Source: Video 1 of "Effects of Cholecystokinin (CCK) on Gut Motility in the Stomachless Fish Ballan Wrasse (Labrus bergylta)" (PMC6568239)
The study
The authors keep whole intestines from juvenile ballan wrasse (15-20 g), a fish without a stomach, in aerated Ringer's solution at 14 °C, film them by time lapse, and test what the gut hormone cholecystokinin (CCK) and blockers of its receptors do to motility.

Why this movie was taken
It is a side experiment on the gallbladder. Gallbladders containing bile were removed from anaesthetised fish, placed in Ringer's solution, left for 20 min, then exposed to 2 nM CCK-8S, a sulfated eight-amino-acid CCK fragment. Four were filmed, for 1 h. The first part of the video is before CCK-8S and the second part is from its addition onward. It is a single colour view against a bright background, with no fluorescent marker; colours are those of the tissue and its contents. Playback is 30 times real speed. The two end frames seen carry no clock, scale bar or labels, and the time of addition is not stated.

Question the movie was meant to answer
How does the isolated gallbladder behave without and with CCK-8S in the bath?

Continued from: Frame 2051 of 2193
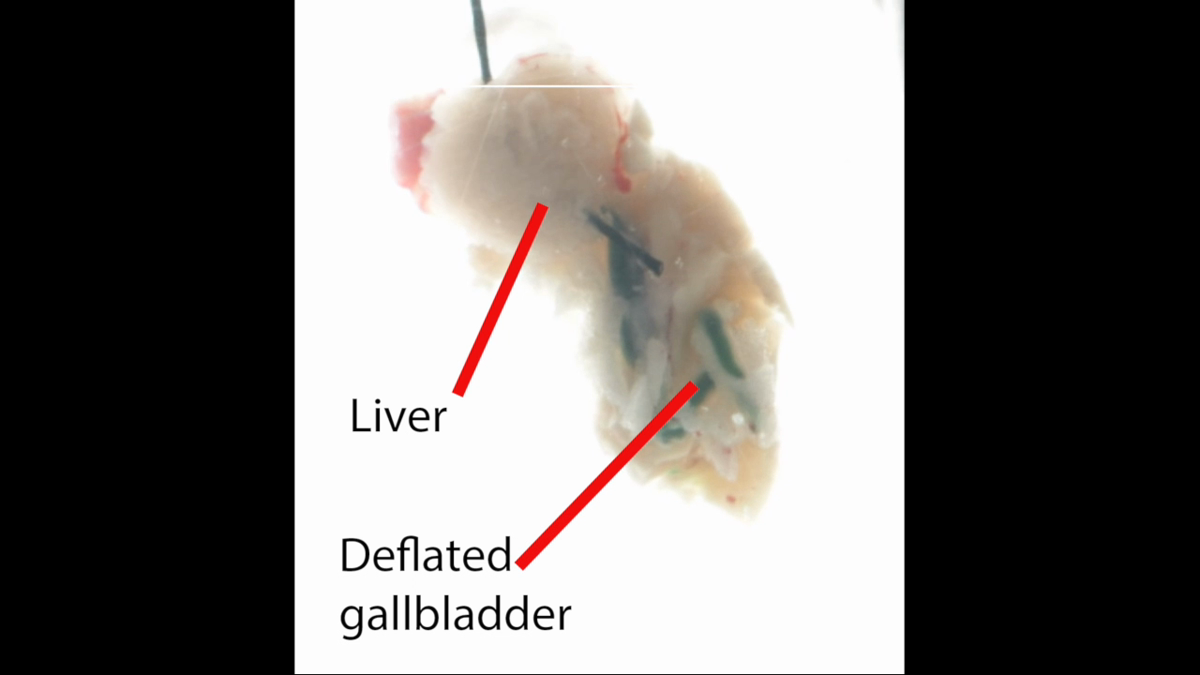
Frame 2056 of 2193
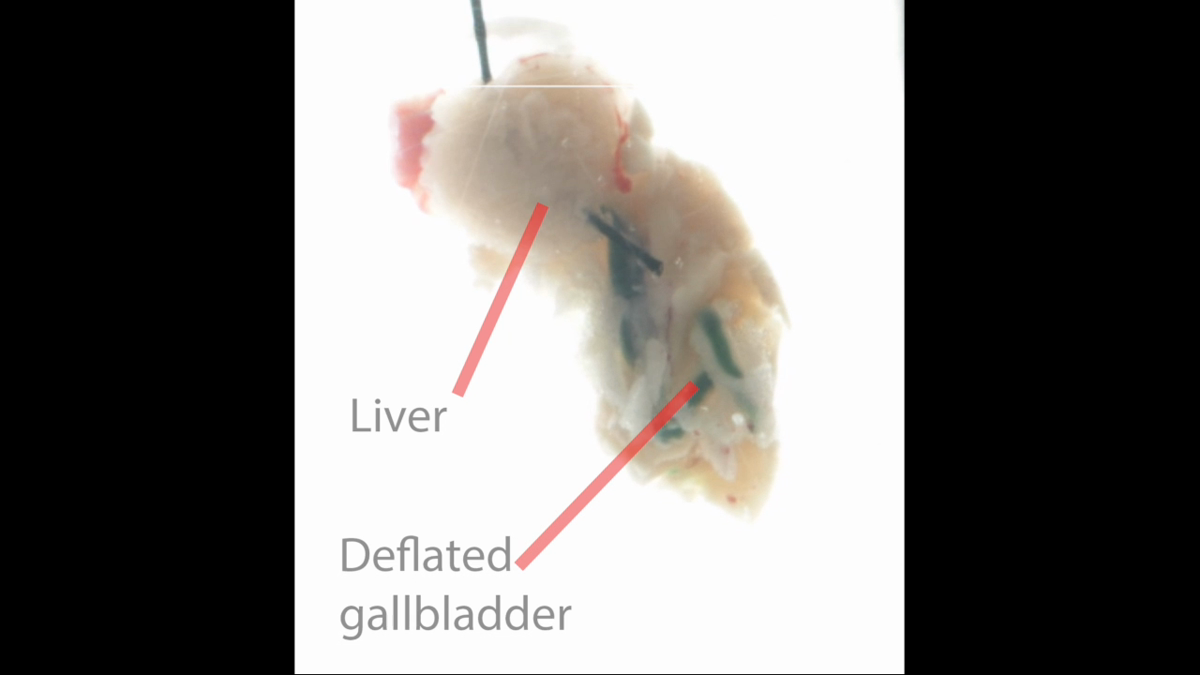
The gallbladder stays deflated with its remaining bile, and neither squeezes nor refills over what is probably a few seconds. The bile column in the exposed limb keeps its length, width and density, the neighbouring bile-dark segments stay where they were, and no bile clouds the Ringer's. The outer flap of the lower tissue shifts very slightly, too little to separate from the settling already described.

So short a stable stretch fits the plateau but cannot tell whether CCK-8S is still holding muscle tone or the emptied sac is simply staying collapsed. It argues only against fast, rhythmic contractions on this timescale, not against the slower waves of the baseline. As the label fades, the two bile segments first seen after the turn begin to show through again, along one line. They are probably the middle limb and neck-side bend of the folded sac, partly covered by pale tissue.

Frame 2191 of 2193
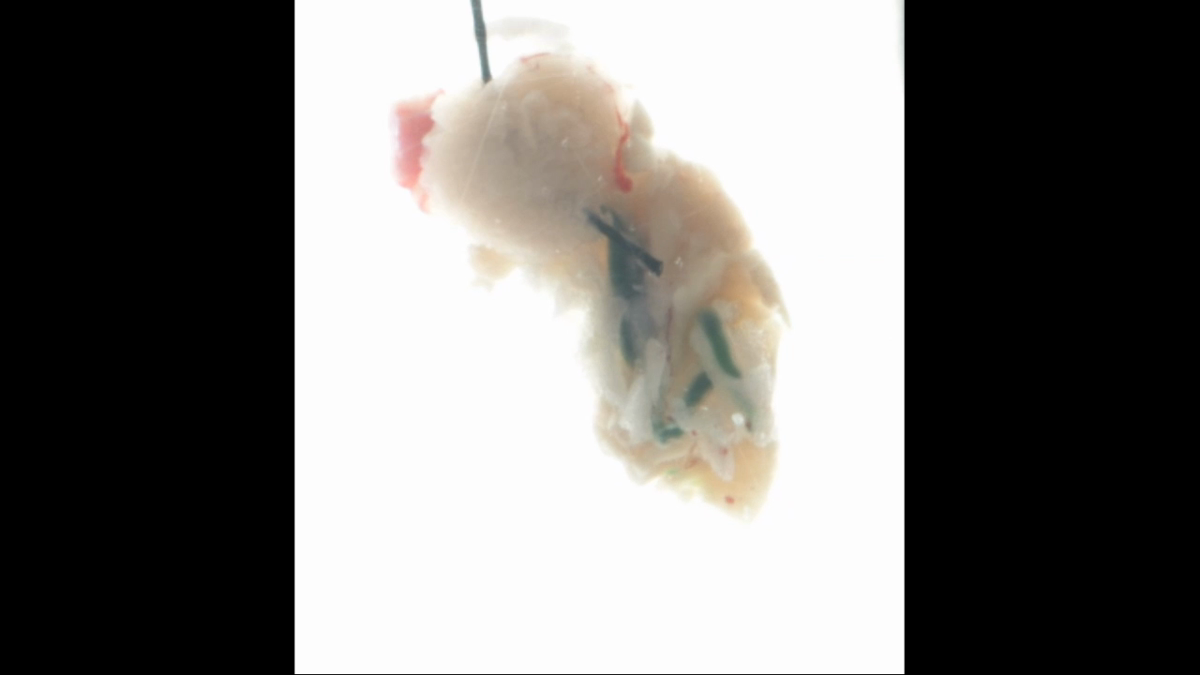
The gallbladder ends the movie deflated but still holding bile, with no further squeeze or refilling over what is probably about two minutes. The bile column in the exposed limb keeps its length, width and density. A brief small swing of the lower tissue, as a bubble-like ring crosses the bath, largely reverses, so it is passive. No travelling wave is apparent either, although two minutes would have held two or three baseline cycles. This supports the plateau, though maintained muscle tone and simple collapse still look alike without a washout.

With the label gone, the bile beside the limb again shows as a short oblique segment and a lower patch, the same two seen just after the turn, probably middle limb and neck-side bend. The pale gap between them could be a pinched wall or tissue covering a continuous sac.

Overall, this gallbladder ran repeated contraction waves toward its neck without evident emptying before CCK-8S, then narrowed within a few minutes and stayed narrow after it, probably through CCK receptors on muscle, nerves or interstitial cells. Bile outflow was inferred, not seen, and handling or rotation may exaggerate the change.

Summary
The gallbladder stores bile behind a resistive outlet; when wall muscle contracts, bile should pass down the duct. In mammals, gut CCK triggers this through receptors on muscle, nerves and probably interstitial cells [PMC6010895]. The times here assume 30 frames per second at 30-fold speed, about one second per frame. The preparation seems repositioned between frames 1 and 6, and its support shifts again near frame 30.

From about frame 140, and regularly from about frame 250, contraction waves ran along the sac's middle limb from far shoulder to neck-side bend. They recurred about every 44 s, later about every 52 s, crossed the limb in about 20 s, and narrowed it locally by roughly 15-20%. The bile-filled area stayed constant within a few per cent. The bath surface rose out of view near frame 815, and the CCK caption faded in from frame 845 to 866, about 14 min. The sac then curled without reversing. Half of the loss of visible dense bile had occurred by about frame 940 and nearly all by about frame 1105, about 4 min after the caption. By frame 1441 the terminal limb was roughly half its pre-caption width and the middle limb narrower still. The tissue turned abruptly between frames 1477 and 1481, so later widths compare less securely. To the end, about 36 min, the sac stayed slim, still holding bile, with only slight further thinning. No refilling and no bile cloud were seen.

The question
The movie answers partly. Without CCK-8S, the gallbladder stays inflated and is active: repeated waves travel toward the neck without evident emptying (frames 236 to 771). The authors' legend also describes waves of contractions here. After the addition caption (frame 866), the waves give way to a sustained shortening and narrowing, and the sac remains deflated. Frames 866 to 1286 give the best evidence because they precede the abrupt turn; frames 1286 to 1441 show the near-plateau, and 1556 to 2191 show persistence.

This fits a CCK-induced switch from phasic to sustained contraction. Causation is not proven: the exact addition time is missing, this view has no vehicle control or receptor blocker, and attached tissue can twist the sac. Overlapping limbs also exaggerate the loss of area. Bile outflow is inferred from narrowing, not seen. One preparation cannot show how consistent the response is.

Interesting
1. The baseline waves run from blind end toward outlet, yet nothing visibly leaves (frames 236 to 771). In mammals, electrical waves probably also start at the fundus and run toward the cystic duct [PMC6010895]. The waves may mix bile or test the outlet. Confidence that they are wall contractions is high, because narrowing travels along the limb while the suspension stays still; their pacemaker is unknown. Recording pressure, and applying tetrodotoxin, calcium-free Ringer's or a Kit inhibitor, would separate muscle, nerve and interstitial cells.

2. Most narrowing was complete within about 4 min, then slowed nearly to a stop with bile remaining (frames 1105 to 2191). Outlet resistance, receptor desensitisation or passive collapse could set this limit. The plateau is moderately certain; its cause is not. Cannulating or opening the duct, washing out and refilling the sac, or giving a second dose would help.

3. After CCK the travelling waves could not be made out; a once-a-minute sway remained for a while, but liver and neighbouring tissue shared it (frames 1101 to 1433). Sustained tone may override the rhythm, or the slim, overlapping limbs may hide it. Confidence is low. A pinned, unfolded sac with diameter maps before and after CCK-8S would test this.

